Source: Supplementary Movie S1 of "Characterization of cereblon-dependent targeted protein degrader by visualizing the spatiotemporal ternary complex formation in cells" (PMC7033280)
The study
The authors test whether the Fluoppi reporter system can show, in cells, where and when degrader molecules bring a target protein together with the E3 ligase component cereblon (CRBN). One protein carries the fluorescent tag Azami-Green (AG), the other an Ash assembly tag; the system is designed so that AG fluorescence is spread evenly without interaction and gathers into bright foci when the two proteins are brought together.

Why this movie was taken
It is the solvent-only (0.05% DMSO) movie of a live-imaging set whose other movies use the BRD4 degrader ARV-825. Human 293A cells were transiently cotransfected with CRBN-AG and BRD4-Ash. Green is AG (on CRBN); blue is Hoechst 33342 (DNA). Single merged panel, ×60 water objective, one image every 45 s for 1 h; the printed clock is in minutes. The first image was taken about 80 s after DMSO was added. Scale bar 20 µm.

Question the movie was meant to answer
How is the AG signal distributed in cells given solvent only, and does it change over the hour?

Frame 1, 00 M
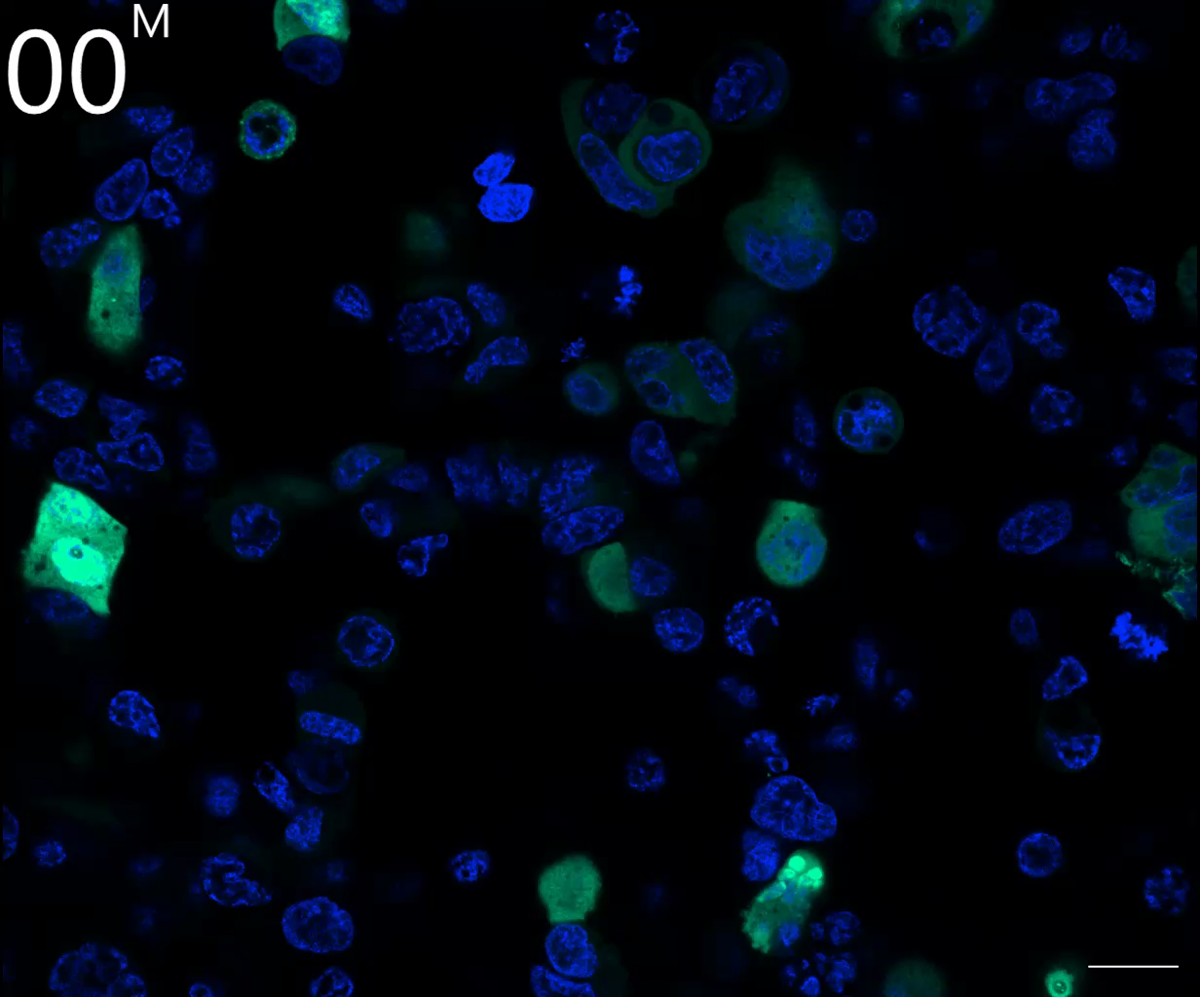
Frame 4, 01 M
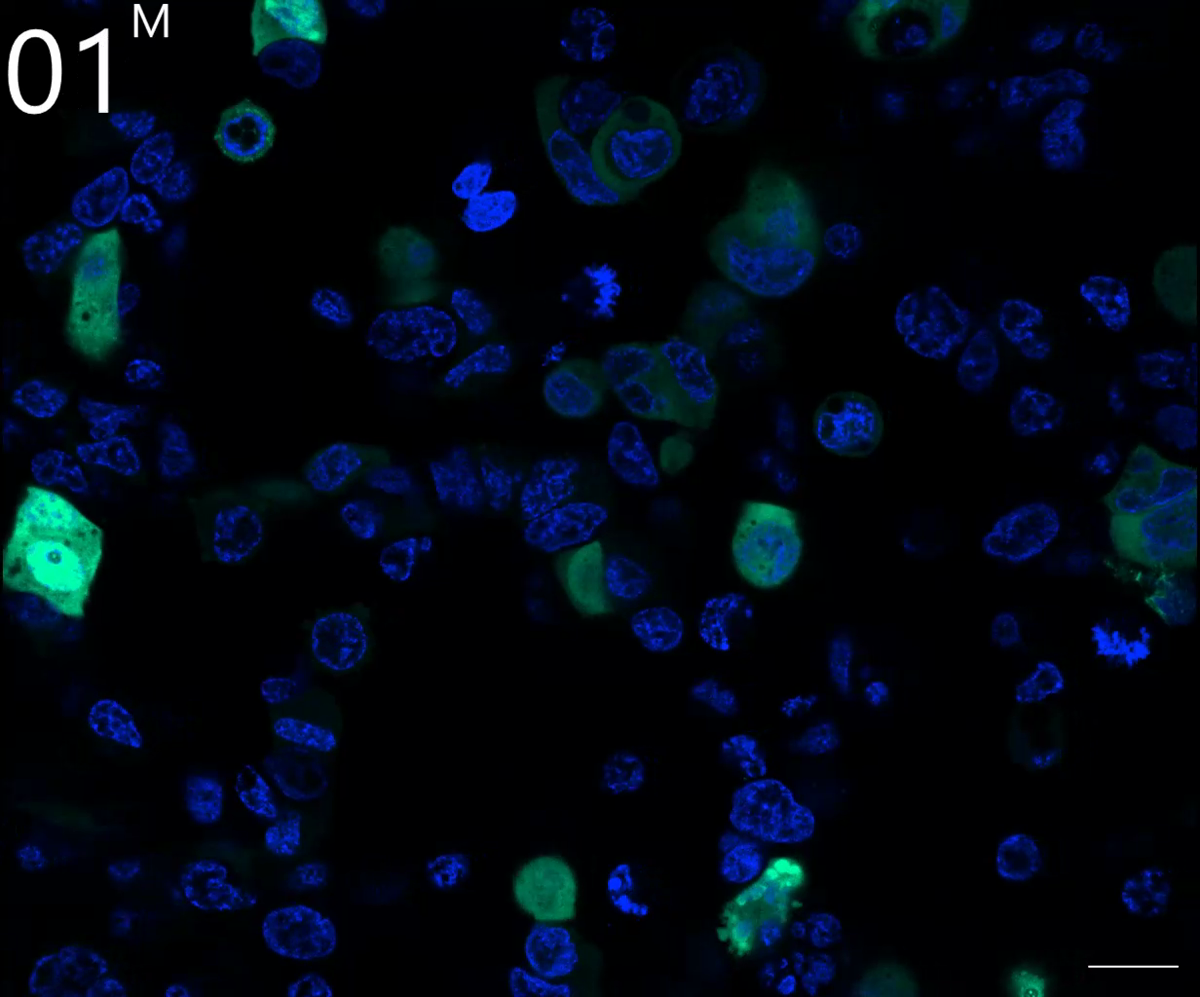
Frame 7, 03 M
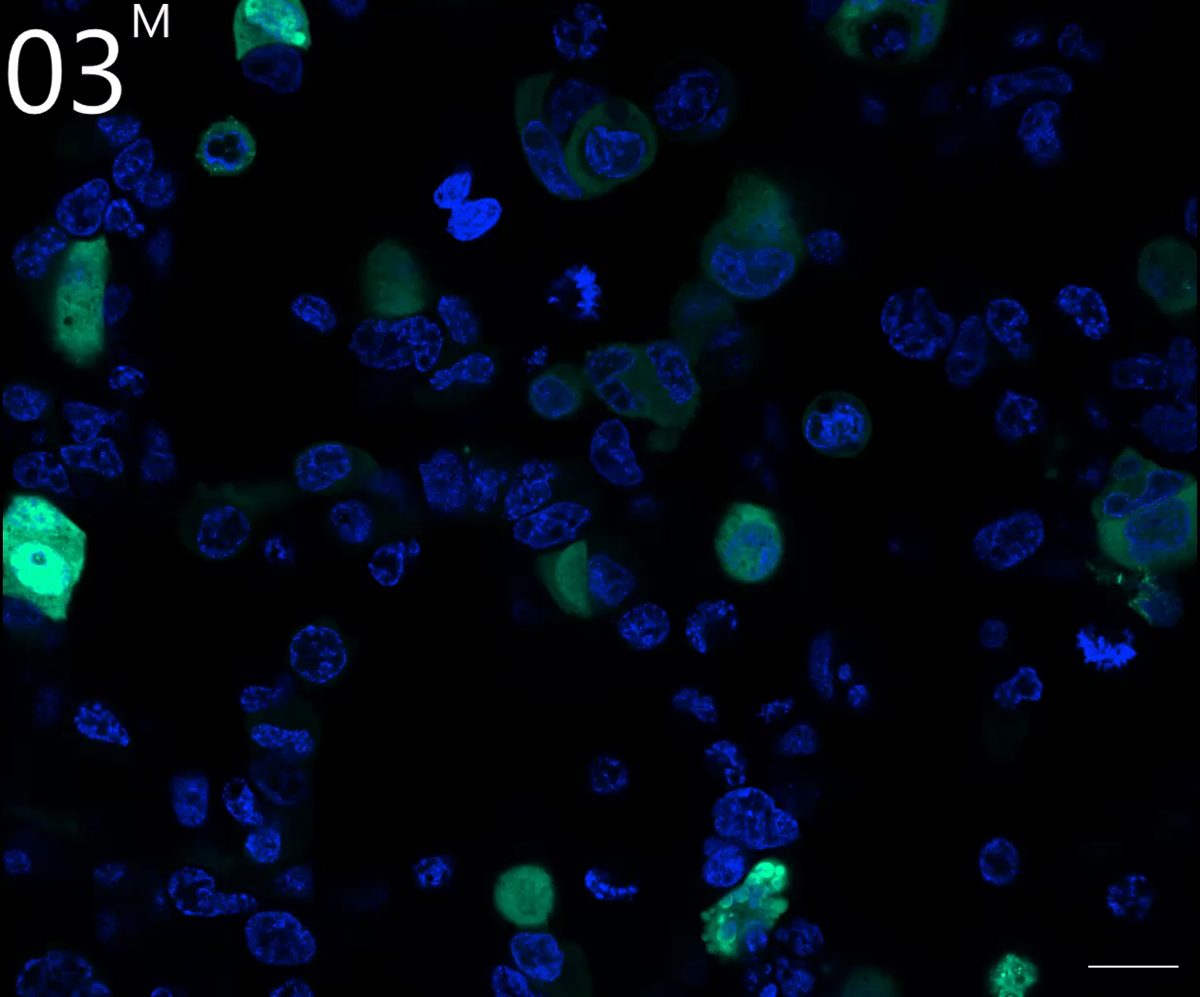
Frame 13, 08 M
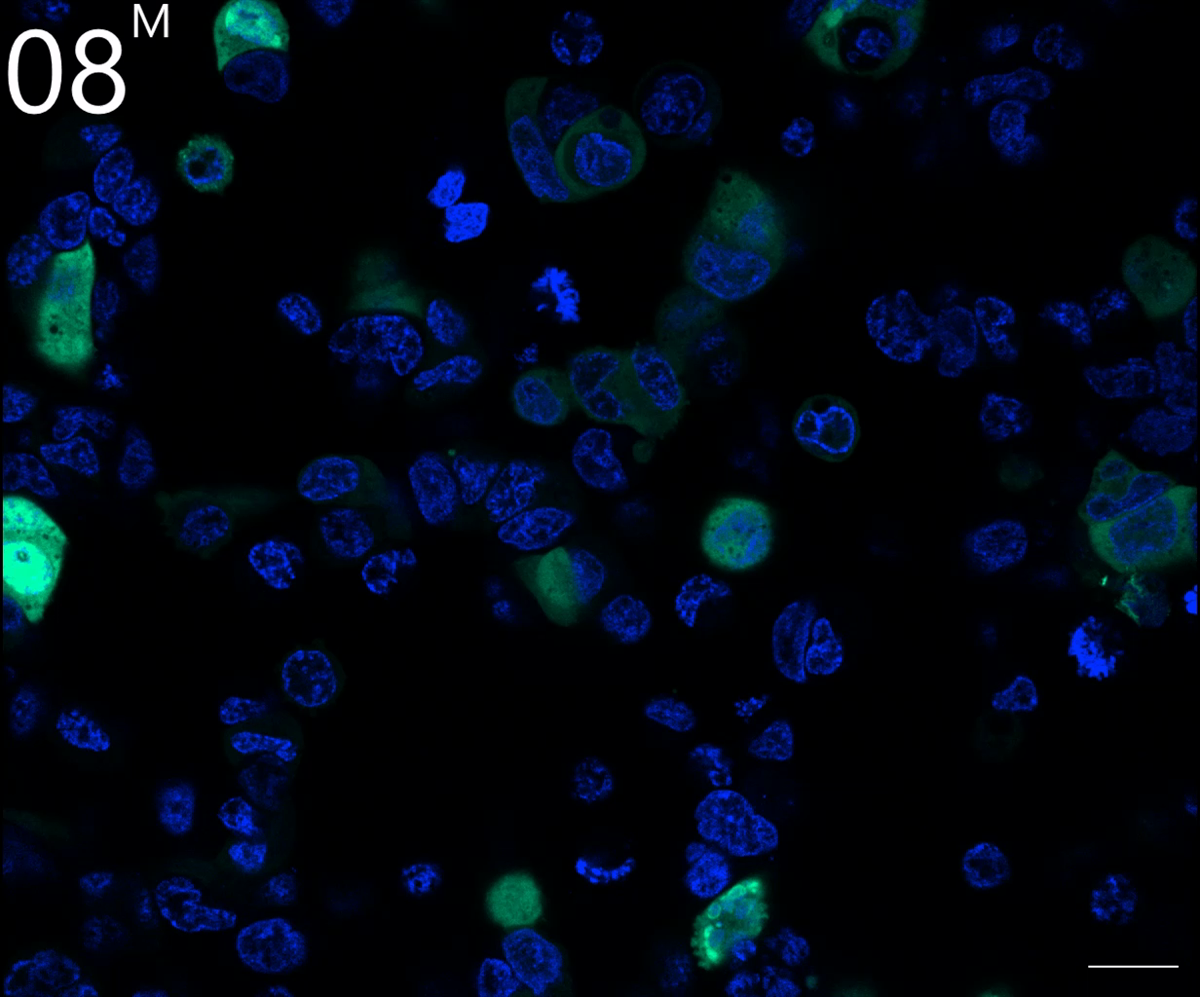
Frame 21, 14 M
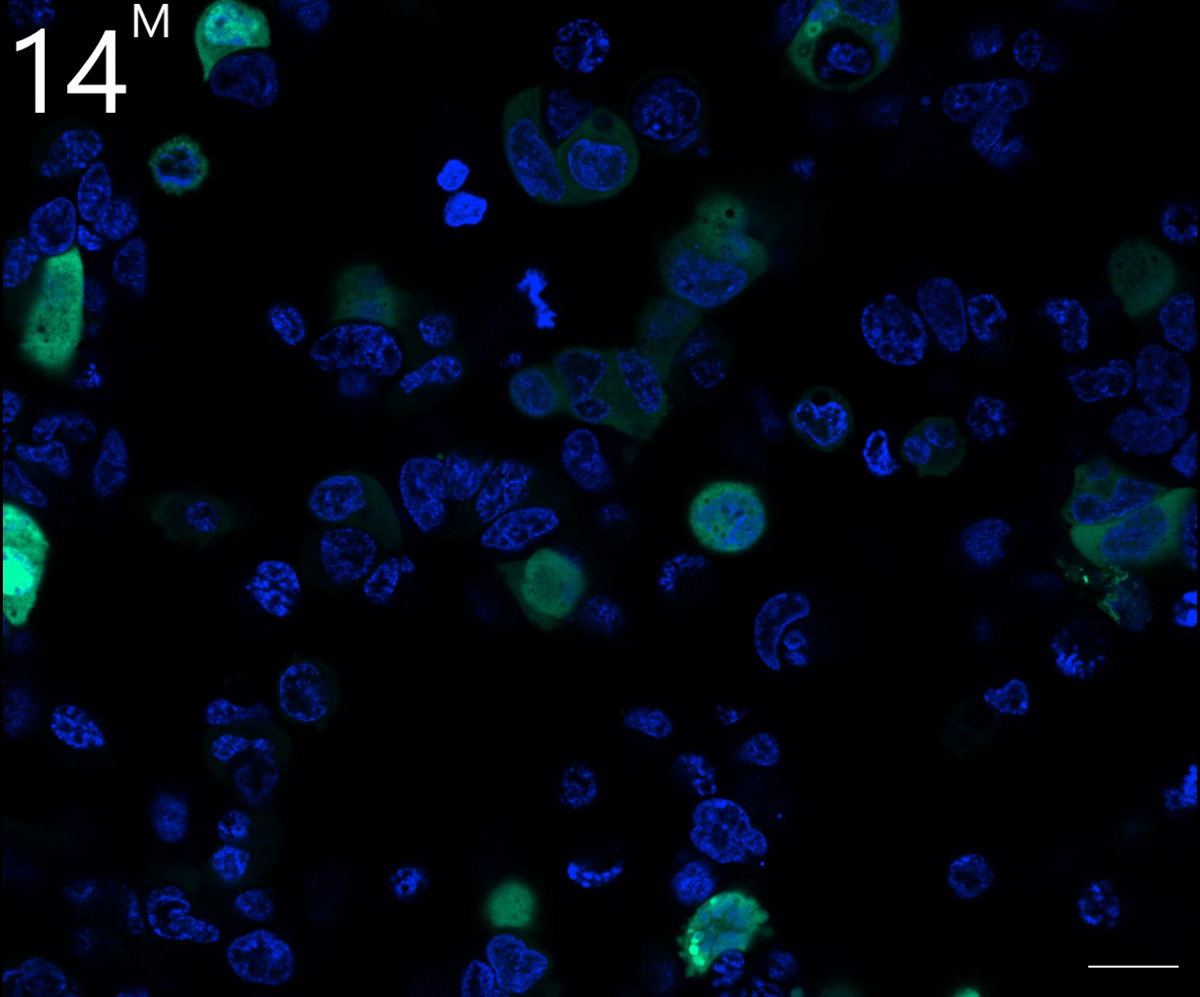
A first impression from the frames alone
Chromatin ring around an AG-free centre, which passes through a two-hole stage and ends as one large hole, with brief AG dots inside the void. Seen: the notes followed only this cell's AG rim, but its Hoechst is also unusual. DNA forms an irregular ring around a centre that lacks both Hoechst and AG. At about 22-27 min one or a few tiny AG dots sit inside that void. At about 33-47 min the void looks like two round holes separated by chromatin, and by 51-58 min it is one wide hole with a thin, bright DNA rim, while rim specks return. Known: peripheral ring condensation of chromatin is an early apoptotic form, and a prometaphase chromosome ring seen end-on also looks hollow. Inference: soluble CRBN-AG should fill the centre of a mitotic ring, so an AG-free centre fits a vacuole, swollen nucleoli or ring-condensed chromatin better. The rim specks may then belong to a dying or vacuolated cell rather than to surface folds, as the notes suggested. The internal dots are the only AG spots I can place within a Hoechst-bounded space, so they matter for any automated count of nuclear foci.

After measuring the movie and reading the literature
Hollow-looking nucleus holds three round dark bodies
In one rounded, solvent-treated cell, DNA lines the edge of the nucleus around up to three round dark bodies, probably nucleoli, with small reporter dots between them; the number of visible holes follows how large a slice of the nucleus is in view rather than time.

What cannot be tested comes first. The movie has one plane and no nucleolar, envelope, BRD4 or death marker, and the finding is one cell. The identity of the dark bodies and the cause of the chromatin pattern are therefore inferred.

What is seen is clear. Hoechst forms a ring around a dark centre, and two holes show in mid-movie. The final 'one wide hole' is not one void. A body counter finds three or more AG-poor bodies in 26 of 80 frames, clustered at the start (4 of 5), middle (10 of 10 in frames 31-40) and end (7 of 9 in 72-80), and in 0 of 26 frames between 43 and 68. A cruder counter found three in only 8 frames. Body number follows nuclear section area (rho 0.74) and not time (rho 0.14), so the series is mainly a changing slice, not remodelling. Field focus alone does not explain the slice changes (correlation 0.46 with the field, 0.21 with a neighbour); the cell may roll or move in depth. The late ring brightening exceeds the field rise, so a real late change remains possible.

The centre is not free of AG. The space between bodies holds 0.35-0.44 of cytoplasmic AG and the bodies 0.12-0.15. Two ordinary cells measured in the drug movies have nucleoplasm at 0.48-0.80 and nucleolus-like holes of similar size and AG level. This favours a bounded nucleus with rounded nucleoli. Against it, the bodies hold less Hoechst than ordinary holes, so vacuoles stay open.

The dots are not brief: 65 of 80 frames, one link of 22 frames, in the space between bodies. A strict detector found dots in the target in 4 of 5 segmented frames; in other S1 AG-positive nuclei it flagged 5 of 56 nucleus-frames, none convincing by eye, while drug-treated S2 gave 89 of 156. Most dots are no brighter than cytoplasm, so cytoplasmic channels are possible.

The cell blebs until about frame 43, then smooths. Early apoptosis fits, but there is no collapse within the hour. Imaged cells had been transfected, frozen, thawed and replated, which may explain stress.

The paper plots a low solvent baseline (Figs 1-4) without describing this nucleus, and says CRBN-AG forms no steady-state foci. Peripheral compaction with voids is known. What remains is one nucleus with persistent dots without degrader: a reason to check condensed nuclei before counting foci, not evidence that they generally carry dots.

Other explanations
Vacuoles, about 15%: smooth, round and very low in Hoechst; against, size and AG match ordinary nucleolus-like holes and they lie in a low-AG compartment. Not excluded.
Prophase with nucleoli, perhaps stalled by imaging, about 10%: rounded cell, bounded nucleus; against, blebbing and no envelope breakdown in 58 min.
Prometaphase ring end-on, about 5%: against, interior AG only 0.35-0.44 of cytoplasm and no progression.
BRD4-Ash droplets as the bodies, about 5%: Ash is unlabelled; not testable.
For the hole series, real one-way remodelling, about 10%: ring is brightest at frames 72-80 beyond the field rise; against, count is unrelated to time (rho 0.14) and follows section (0.74). A real size change of the nucleus itself could also change section area; no z-stack separates the two.
For the dots: spontaneous Fluoppi assemblies or AG aggregates (favoured, untested); cytoplasmic channels between lobes seen end-on (possible; peaks are mostly no brighter than cytoplasm); noise (rejected by multi-frame links).

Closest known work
Nearest opened: PMC4635527 (passages), oxygen and nutrient deprivation condenses chromatin below the nuclear envelope with large DNA-sparse voids, reversibly. Same: peripheral condensation and voids. Different: HL-1 cardiomyocytes, super-resolution, no reporter, different trigger.
PMC9385865 (opened at passages): drug-induced compact spherical nucleoli; there condensed chromatin rings the nucleoli, here it lines the nuclear edge.
PMC5390312 (opened at passages): Fluoppi foci are liquid-like droplets, can occur in the nucleus, and one reporter showed a few cytosolic puncta before stimulation.
PMC9359995 and PMC2713420 (abstract listings only): chromatin compaction and nuclear events in apoptosis. Ring-type apoptotic condensation is textbook knowledge; no primary paper on it was opened.
Left as new: only the persistent AG dots between round bodies in one solvent-treated nucleus.

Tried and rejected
Hollow-nucleus screens: a check missed the target and was discarded; a check found it at 1 of 16 frames, so used for examples only. Loose dot detector flagged 10-14 of 11-19 AG-positive S1 nuclei, mostly dim ones (texture likely), and did not list the target at frames 36 and 75: discarded as uninformative. Stricter detector passes on ARV-825 movies but segments the target in only 5 of 8 frames and already flags 7 of 24 S2 and 5 of 24 S3 nuclei at frame 1, so it is not perfectly specific (S2 drug effect may have begun). LoG body counter undercounts three. Field focus drift as sole cause: not proven. One-way fusion of holes: rejected. My earlier advice that stressed nuclei in general carry dots is withdrawn; only one cell was shown.

